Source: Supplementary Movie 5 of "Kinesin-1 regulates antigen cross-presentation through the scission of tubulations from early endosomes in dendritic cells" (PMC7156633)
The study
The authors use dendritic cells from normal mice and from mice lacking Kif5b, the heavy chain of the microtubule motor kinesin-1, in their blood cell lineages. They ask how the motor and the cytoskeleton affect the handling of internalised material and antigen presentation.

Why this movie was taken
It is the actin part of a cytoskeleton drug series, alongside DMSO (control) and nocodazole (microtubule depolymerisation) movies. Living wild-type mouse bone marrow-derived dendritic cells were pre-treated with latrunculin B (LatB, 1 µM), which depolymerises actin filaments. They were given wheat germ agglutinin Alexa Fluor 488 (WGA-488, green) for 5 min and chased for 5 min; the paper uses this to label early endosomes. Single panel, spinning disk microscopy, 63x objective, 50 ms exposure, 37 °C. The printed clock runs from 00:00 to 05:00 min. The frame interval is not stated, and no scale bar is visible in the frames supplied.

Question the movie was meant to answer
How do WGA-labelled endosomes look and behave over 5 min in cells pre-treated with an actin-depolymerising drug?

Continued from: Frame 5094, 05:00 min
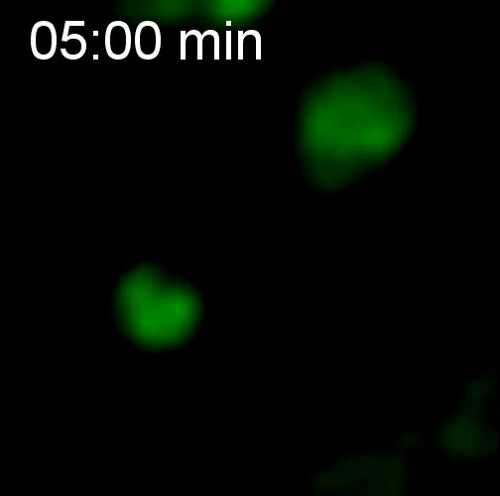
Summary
Dendritic cells sort internalised glycoproteins in early endosomes, where microtubule motors pull membrane out and branched actin helps organise and sever it [PMC8047104]. WGA should mark these endosomes, although the ribbon may be cell surface. With LatB present, the compartments kept moving and remodelling. A small body stretched from the large endosome, lost its strand by 3 s, regained it at 3.7 s and was clear from about 4.5 s, a possible fission. The large endosome then pushed out points and retracted them (such as 15–25 s), shuffled its WGA-rich domains and never visibly divided. The first vesicle reached the ribbon at 64 s, stayed joined until about 84 s and left. At 106–107 s it sent a thread to the ribbon, whose new arm then grew from that spot. A second vesicle touched the first at 192 s, then the ribbon at 203–206 s and repeatedly afterwards. A dim body apparently merged with the first vesicle at 230–233 s. A bead on a strand stood off this vesicle from 267 s and was drawn back by about 278 s; the remaining arm was gone by 282 s. Motors on spared microtubules, opposed by membrane tension, probably drove most of this; vesicles carrying opposing motors reverse and elongate in the same way in vitro [PMC10662051].

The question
The movie shows one large, lobed or rounded endosome, small vesicles that change shape and reverse often, and a flexible ribbon that may be tubular endosome. Short directed steps (62–64 s, 193–203 s) and pulled-out tips that recoil (15–25 s, 267–282 s) show that WGA-labelled membranes stay mobile after LatB. The large endosome remains whole throughout. The companion movies help: in the DMSO cell, long branching tubules and sheet-like meshes repeatedly extend and rearrange, while in the nocodazole cell the compartments stay compact and barely change. WGA-positive area overlaps with itself about 10 s later by roughly 20% with DMSO, 58% with LatB and 72% with nocodazole. Endosome remodelling under LatB is thus intermediate in these fields, with fewer long tubules than in DMSO. Each is one small field in one optical plane, with different object sizes and no actin or microtubule label, so rare fission under LatB is an observation, not a demonstrated drug effect.

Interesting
First, both vesicles touched the ribbon and left still WGA-rich, and the thread at 107 s may have left membrane behind. This could be reversible tethering, kiss-and-run exchange or tubule capture. I am fairly sure of close approach, but unsure of membrane continuity. Fast volumetric imaging with two cargo colours, loaded in successive pulses, would test transfer.

Second, protrusions usually recoiled without a visible carrier, and strands often vanished and returned. Motors may detach before scission, or scission may need actin. I am sure of the recoil, but unsure of the cause. Counting tubule lifetimes and breaks in DMSO, LatB and Kif5b-deficient cells, with microtubules labelled, would separate these.

Third, the large endosome loses about 70% of its signal by 05:00, while the first vesicle ends about three times as WGA-rich as at 02:37. The apparent merger at 230 s may explain part of its gain; bleaching and focus probably explain much of the rest, and redistribution of cargo between the two is a weak possibility. Photoactivating cargo in one endosome and measuring whole volumes, corrected for bleaching, would test it.

